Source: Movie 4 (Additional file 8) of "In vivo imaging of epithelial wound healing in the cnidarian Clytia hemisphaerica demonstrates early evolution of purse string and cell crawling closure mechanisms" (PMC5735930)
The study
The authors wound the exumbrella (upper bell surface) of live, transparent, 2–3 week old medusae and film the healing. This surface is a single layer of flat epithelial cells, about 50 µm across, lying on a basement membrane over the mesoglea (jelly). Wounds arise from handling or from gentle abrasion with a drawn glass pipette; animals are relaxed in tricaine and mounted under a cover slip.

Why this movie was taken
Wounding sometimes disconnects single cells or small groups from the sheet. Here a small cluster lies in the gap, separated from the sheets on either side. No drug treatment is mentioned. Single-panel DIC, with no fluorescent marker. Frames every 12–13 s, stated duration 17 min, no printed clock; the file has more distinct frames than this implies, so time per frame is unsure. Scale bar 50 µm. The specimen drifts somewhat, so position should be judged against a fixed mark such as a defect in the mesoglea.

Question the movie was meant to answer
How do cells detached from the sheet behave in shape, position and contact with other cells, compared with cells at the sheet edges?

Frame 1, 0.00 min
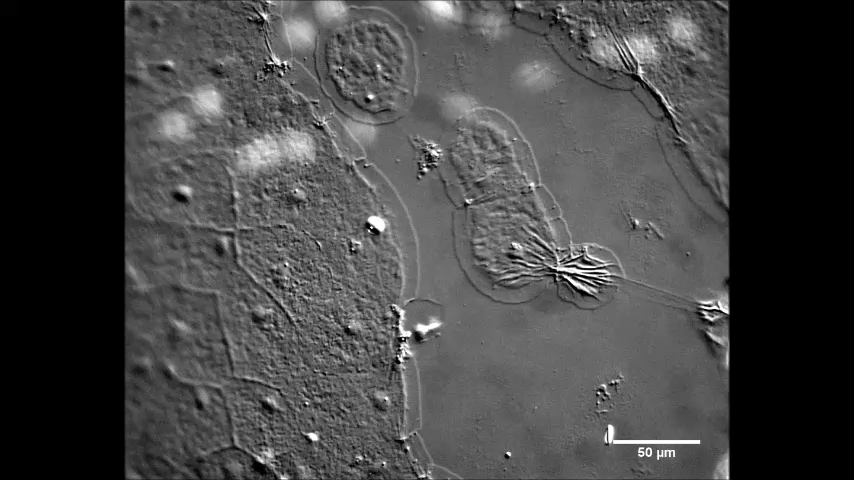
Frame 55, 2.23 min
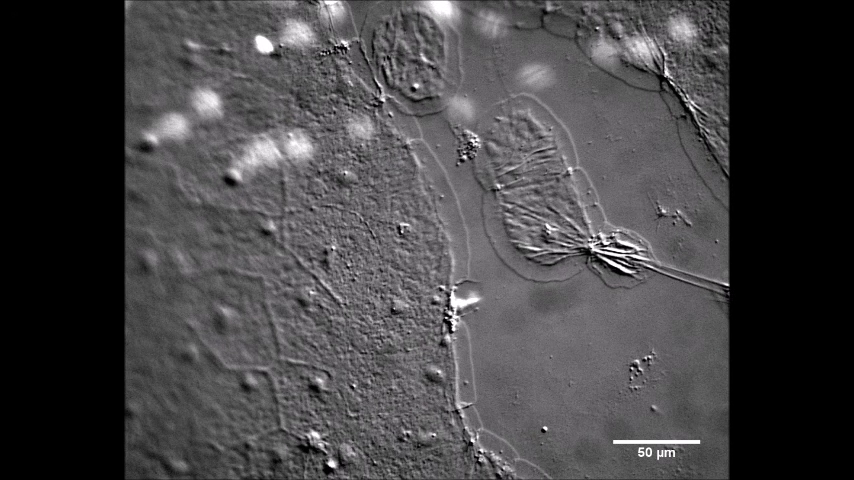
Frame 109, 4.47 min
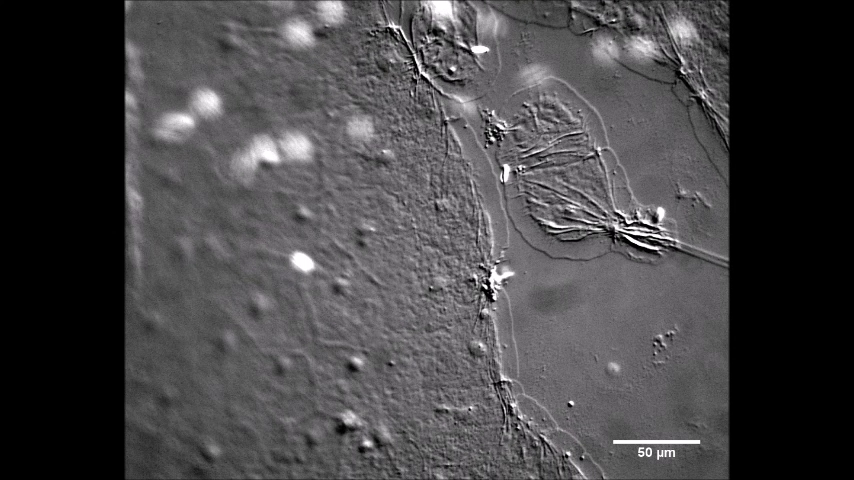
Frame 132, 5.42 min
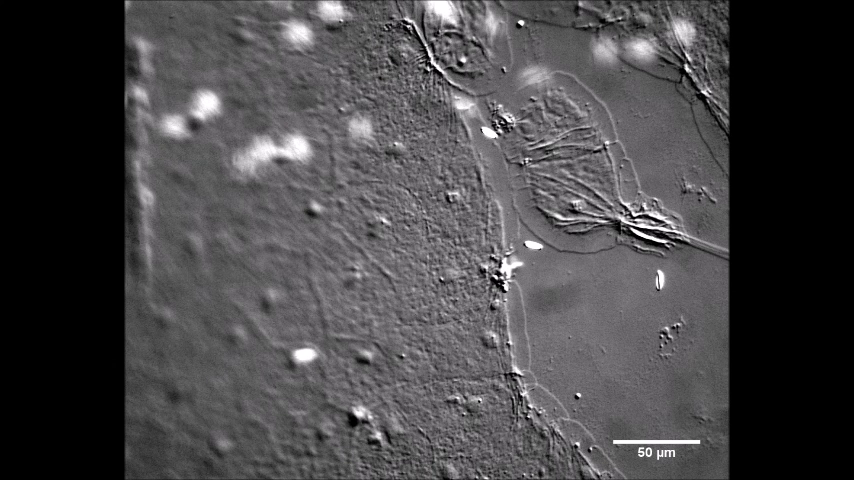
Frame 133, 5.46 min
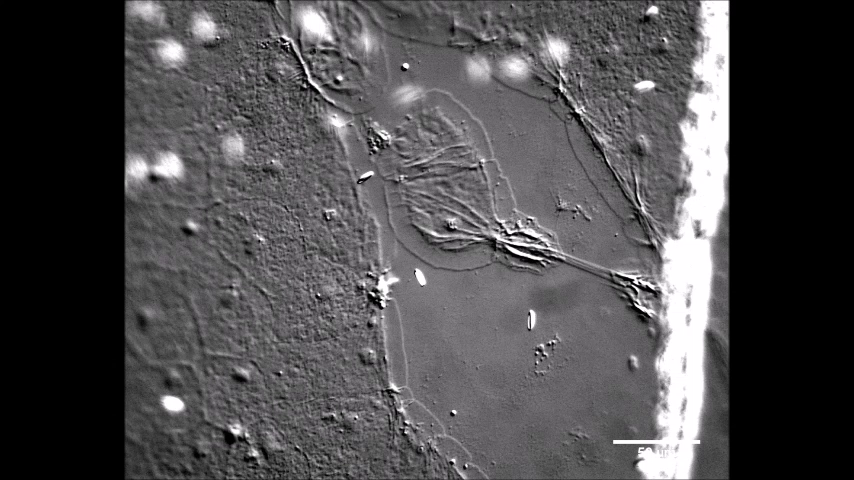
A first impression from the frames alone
The exposed substrate keeps shrinking through the whole movie, by roughly a third along one line. Seen: the two debris marks are about 97-99 µm apart at the start, about 84 µm at 5.4 min, about 70 µm near 12 min and perhaps about 63 µm at the end (approximate readings). Distances across the other axis also shorten early. The cluster widens while this occurs, so it is not a change of magnification. After about 9 min cells reach the debris chain and may drag it, so only the earlier part is clean. Inference: cell traction may gather the basement membrane and jelly, so that part of closure is wound-bed contraction; recoil or slow bending of the bell could do the same.

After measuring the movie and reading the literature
One wound's floor shrinks while cells close it
In one filmed jellyfish wound, marks on the exposed floor that cells crawl over drew together by about a tenth in each direction within five minutes, although three other wounds showed no such floor-wide shrinkage and the cause is untested.

First the limits: this is one wound of four that could be measured, the other three do not show floor-wide shrinkage, and the tests that would name the cause (floor marks far from the wound, blocked contraction in the same geometry, cell-free jelly) cannot be run on these movies.

When a patch of the jellyfish's outer skin is torn away, cells crawl over the bare basement membrane to close the gap. The source paper treats marks on that floor as fixed points. The first reader saw two such marks approach each other. They do.

After allowing for repeated frames and a stage move, I tracked the marks. The chain and the granular patch start 98.8 µm apart, are 85.0 µm apart at 5.4 min and 63.5 µm at the end; other directions shorten by 6-9% in 5 min. Sixty-seven floor points give an area loss of 18.5% in that time, before cells visibly reach the chain. The left cell sheet does not shrink (+3.5%), so magnification is excluded; tilt would need about 29° and would defocus a mark. The figure of 18.5% averages over ground partly covered by the cluster: the truly open lower floor loses only 7.7%, and the area by the patch 5-6%. After about 9 min cells touch marks and may drag them, so late values are upper bounds.

What pulls? Strain is largest in the column crossed by the taut strand between the detached cluster and the right sheet, and in open floor nearly stops after 5 min (the last fit was pre-filtered). That suggests attached cells. But the rate is highest at the start and decays, as rebound after scraping and cover-slip pressure would, and the cluster itself changes shape differently from the floor. Untreated Movies 1 and 3 close without floor-wide contraction, so the lack of it under blebbistatin proves nothing. I put cell pull at about 45% and rebound at about 35%.

The paper does not report this in what I read. Its Fig. 5 calls the nucleus-to-patch distance constant; I measure a 7% loss. Its conclusion that the cluster does not migrate still holds: the cluster sits within about 2 µm of where the floor carries it.

Jelly rearrangement near wounds is known in cut Clytia over hours, and substrate compression by attached cables is cited for cultured cells. What remains is a new case of a known kind: floor strain within minutes, seen once, cause open.

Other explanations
1. Passive rebound or slow flow of jelly after abrasion and cover-slip pressure (about 0.35). For: early deceleration (-1.39, -0.82, -0.67, -0.54 %/image); absence in three other wounds, which may have been mounted differently. Against: uneven strain, and open floor that nearly stops shrinking while the chain-patch line does not; but rebound could itself be uneven. Not excluded.

2. Bell bending or muscle contraction (about 0.10). For: live animal, slow drift. Against: left sheet does not shrink (weak, since it slides), and steady progress through drift reversal.

3. Loose debris sliding over a still floor (about 0.06 early; likely in part after about 9 min, and for debris D from the start). Against, early: faint specks around the chain and over the lower floor move smoothly with the large marks, residuals 0.8-1.1 px within zones.

4. Tilt or rolling (about 0.03). A 13% shortening needs about 29° of tilt, about 40 µm of height over this distance, yet both marks stay in focus (calculation).

5. Magnification or splice (under 0.01). Left sheet does not shrink; splice step -0.9%.

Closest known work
Nearest: PMC7524552 (opened), regenerating Clytia. Dye droplets show mesoglea rearranged near the wound during actomyosin-driven remodelling, distal jelly unaffected. Same: species, jelly deformed near a wound. Differs: cut medusae, constriction over 1-12 h. What is left as new: a measured strain of the exumbrella floor within minutes under crawling cells, in one wound, cause unknown.

PMC4309897 (opened): keratinocyte gaps; traction first points away from the gap centre, later into it; cites earlier work that substrate-attached cables aid closure by compressing the substrate. Cultured cells, artificial substrate.

PMC13329811 (opened in part): 2026 Clytia wound study. Contraction of tissue and actin rings, and rebound of decompressed mesoglea as a possible cause of wounds, which favours rival 1; no floor strain in the passages read.

PMC4799373 (search abstract only): fibroblast gap closure begins with whole-tissue deformation. PMC10620158 (abstract only): extracellular ATP in Clytia wounds.

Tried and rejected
Local affine image registration correlated poorly around the chain, debris D and the sheet (0.3-0.6) and was not used there; the patch registered well (0.8-0.9) and strained little, so it may be a semi-rigid clump or the open floor there may strain little. A first tracking run with a wrong splice offset lost most marks and was redone. A dark smudge and soft bright blobs do not follow the tissue (camera or cover-slip dirt) and were excluded. Tracks at s3, s4, dotR, L1, L6, L7 and L5 had low-match steps and are not relied on; L2-L5 alone shortened by 21%, unlike the sheet-wide fit. Magnification, tilt and splice were tested and rejected. Movie 2 tracking failed, so its silence is not evidence. The right-sheet margin shrank -9.4% [-12.6,-5.4] at 5.4-10 min; it is near the wound and is no far control. All calls are used, so the DMSO movie and the unopened movies stay unmeasured.

